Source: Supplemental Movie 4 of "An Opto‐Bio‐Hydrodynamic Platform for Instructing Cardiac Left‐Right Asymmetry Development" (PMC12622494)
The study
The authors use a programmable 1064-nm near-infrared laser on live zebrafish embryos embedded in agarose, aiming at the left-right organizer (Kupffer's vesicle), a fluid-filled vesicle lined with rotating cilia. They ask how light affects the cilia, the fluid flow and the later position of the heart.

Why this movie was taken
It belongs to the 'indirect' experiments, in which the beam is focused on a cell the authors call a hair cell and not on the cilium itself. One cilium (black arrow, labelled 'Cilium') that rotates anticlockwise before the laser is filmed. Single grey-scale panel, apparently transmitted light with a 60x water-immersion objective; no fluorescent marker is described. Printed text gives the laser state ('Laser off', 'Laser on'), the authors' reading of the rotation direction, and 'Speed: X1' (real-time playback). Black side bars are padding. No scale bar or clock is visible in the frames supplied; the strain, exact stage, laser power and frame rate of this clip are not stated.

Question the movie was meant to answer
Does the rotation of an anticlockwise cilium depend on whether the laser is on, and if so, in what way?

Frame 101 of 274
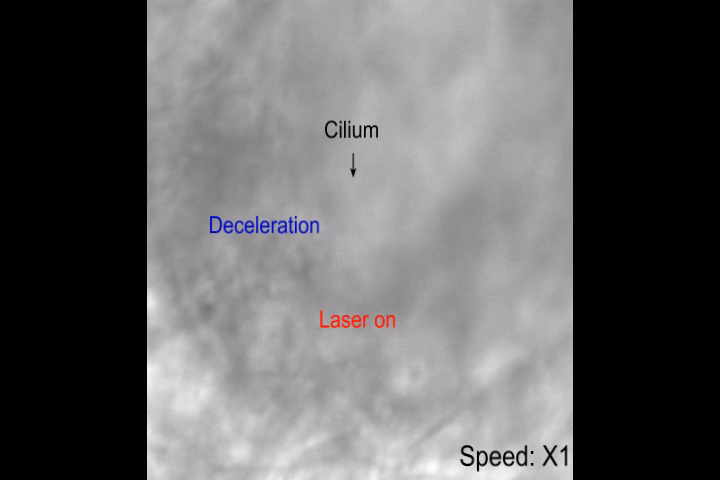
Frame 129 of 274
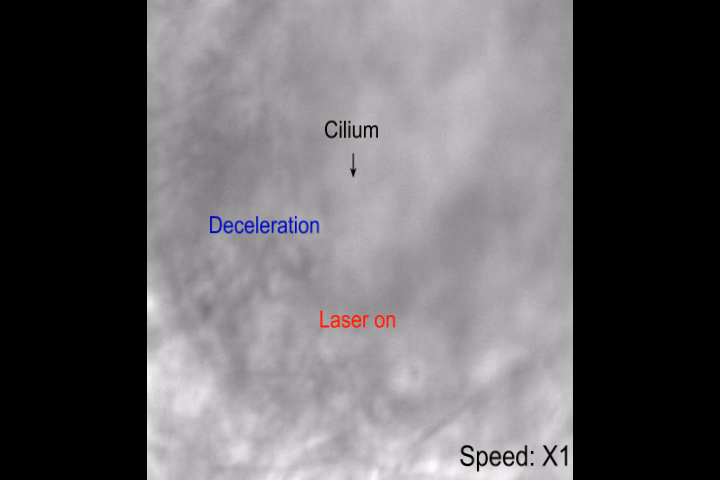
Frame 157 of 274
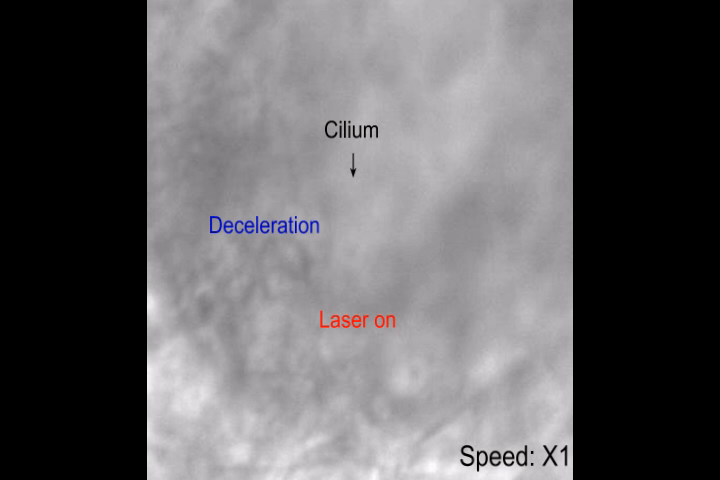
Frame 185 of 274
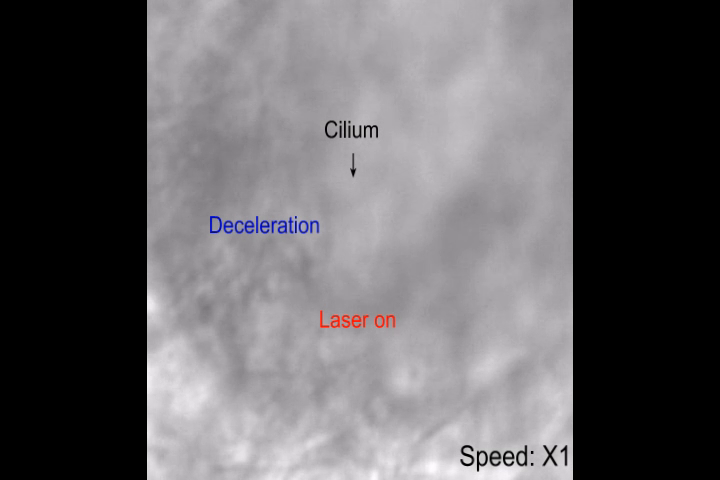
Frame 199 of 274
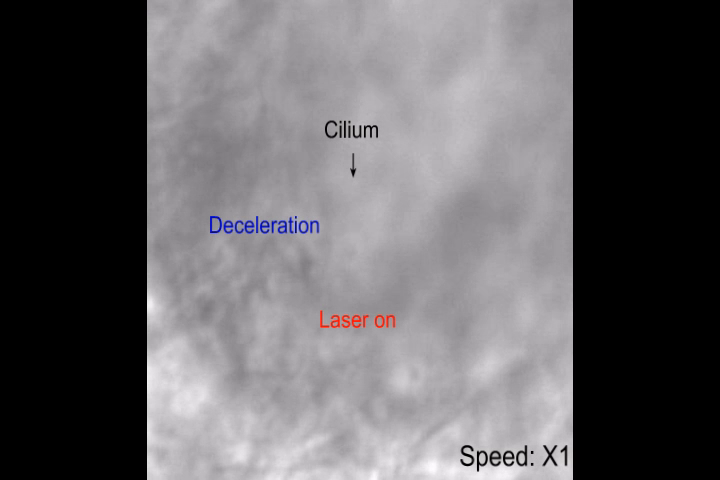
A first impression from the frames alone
Apparent rotation shifts in one sense overall under the laser, while the same shapes replay backwards after the reversal. Seen: about 13-14 frames per anticlockwise turn late in baseline, about 21 on the laser plateau, then about 10-11 per clockwise turn. With clockwise positive, this is about -0.07, -0.05 and +0.10 turns per frame, a net shift toward clockwise. The spot, segment and curved-line shapes recur in reverse order with the same bend. Known: cilia in this organ beat at 33-40 turns per second (PMC5608511), and viscous drag should normally alter the bend in a true reversal. Inference: a clockwise beat whose frequency rises past the frame rate or a multiple of it (or an anticlockwise beat falling past it) would look like slowing and then reversal, with no reversal of dynein activity. This bears directly on the paper's claim.

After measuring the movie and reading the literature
Laser-reversed cilium may be a camera illusion
In the one filmed case, a zebrafish cilium that seems to slow and then spin backwards under a laser passes through broadly the same shapes in reverse order, which could be a fast beat changing speed past a too-slow camera rather than a real reversal, but the deciding test, the camera's frame rate, is missing.

The test that would decide this, filming the same cilium at a known high frame rate, cannot be run here, and no acquisition rate for cilia was found in the source. What follows is a ranking of explanations for one cilium and one event.

Cilia of the zebrafish left-right organizer spin at 33-40 Hz when filmed at 500 fps. In this movie one cilium appears to turn less than a tenth of a revolution per frame, slows when a near-infrared laser is on, and then turns the other way. The authors read a true reversal.

The motion is confirmed. Rates are -0.070 turns per frame late in baseline, -0.045 under the laser until frame 198, then +0.057 rising to about +0.09. Four empty patches do not fit the template, and a laser-off template reproduces the result on held-out laser frames. The captions do not mark splices and the clip is not played backwards.

Broadly the same shapes recur in reverse order, but not exactly: 6 of 6 comparisons across senses (0.645-0.669) are below 4 of 4 within a sense (0.691-0.785). Drift may explain this, or the beat may truly differ. The rate was already drifting toward zero before the laser, and just before the turn it swung to -0.085 and flipped within about three frames, which is not a clean frequency sweep.

Both other testable movies shift upward in turns per frame: 0.116 to 0.215 in a cilium labelled clockwise, and 0.185 to 0.338 with rising power in another whose sense I did not measure, with no rise between 30 and 60 mW. So 3 of 3 cilia shift the same way in number, and one rule, faster beating seen by a slow camera, would cover acceleration and reversal. The paper's flow, about 16 um/s, also seems high for cilia averaging 12 rev/s, since 25-Hz cilia are quoted with about 10 um/s. That is inference.

Against aliasing: Methods mention a high-speed camera, and flow rose 1.53-fold, matching the reported 1.48-fold speed-up rather than the roughly 16% that aliasing near one turn per frame implies.

Verdict: observation confirmed. Aliasing is the most likely cause (67% for a rising beat), true reversal about 20%; the movie cannot decide. The shift is reported in the paper (Fig. 3); the aliasing reading was not found there. Undersampling error in ciliary films is known (PMC9178357), so this is at most a new case of a known kind, though it bears on a main claim. The images of Figs S4 and S10-S12 were not viewed.

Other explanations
1. True reversal of a slow cilium, as the paper states: about 20%. For: the stated high-speed camera, repeated cycles and power dependence, a flow gain equal to the reported speed-up, and shapes that agree less well across senses than within. Against: rates far below the published 33-40 Hz and shapes still broadly alike.
2. Aliasing of an anticlockwise beat that slows: about 8%, separate from the 67%. Fits the same pixels. Against: flow rises under the laser.
3. Damaged or passively driven cilium: about 3%. Against: regular full cycles; nothing else in the field is locked to it.
4. Editing: about 1%. Against: no jump at captions, no tissue mirror.
5. Spontaneous drift of beat rate, not laser-caused: about 1% as the whole explanation, but it may contribute, since the rate was already drifting before the laser.
Tracking or compression artefact: excluded by the controls.

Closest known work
Nearest opened: PMC9178357: ciliary movies down-sampled to 30-60 fps give falsely low beat frequency; >=150 fps advised. Same undersampling error; it concerns airway and ependymal frequency. What is left as new is only its application to an apparent light-driven change of direction in one published cilium.
PMC12622494 (source, opened): same shift, read as true reversal.
PMC5608511 (opened): Kupffer's vesicle cilia 33-40 Hz at 500 fps; no laser.
PMC5544429 (opened): clockwise from the tip, 25 Hz in the model, flow about 10 um/s; no laser in the passages read.
PMC6586612, PMC5383854: abstracts only.
Searches in checks found no paper reporting or disputing light-induced reversal of these cilia.

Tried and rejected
Splice and backward playback: not supported. Other cilia in the same field as an internal check: none resolved. Motion blur as a test of true speed: spot depth alike in all states (-9.0, -8.8, -8.9); does not discriminate. True frequency from clip timing: 25 fps is only guessed from captions at multiples of 50 frames; on that guess Movie 3 gives 2.9 -> 5.4 rev/s, not Fig. 3b's 9.0 -> 13.3, and this movie gives -1.9 -> +2.3, not Fig. 3e's -2.9 -> +4.6, so clock or cilium differs. Movie 5 at 120 mW: spot on about every second frame for a short stretch (frames 328-334) but no usable spectral peak. Movie 3 tracking is noisy late (dip near frame 238); its spectrum independently gives 0.119 -> 0.222. Dropped from the first version: that the laser effect is 'additive' across cilia (not tested) and that all published reversals are illusory (only one filmed).

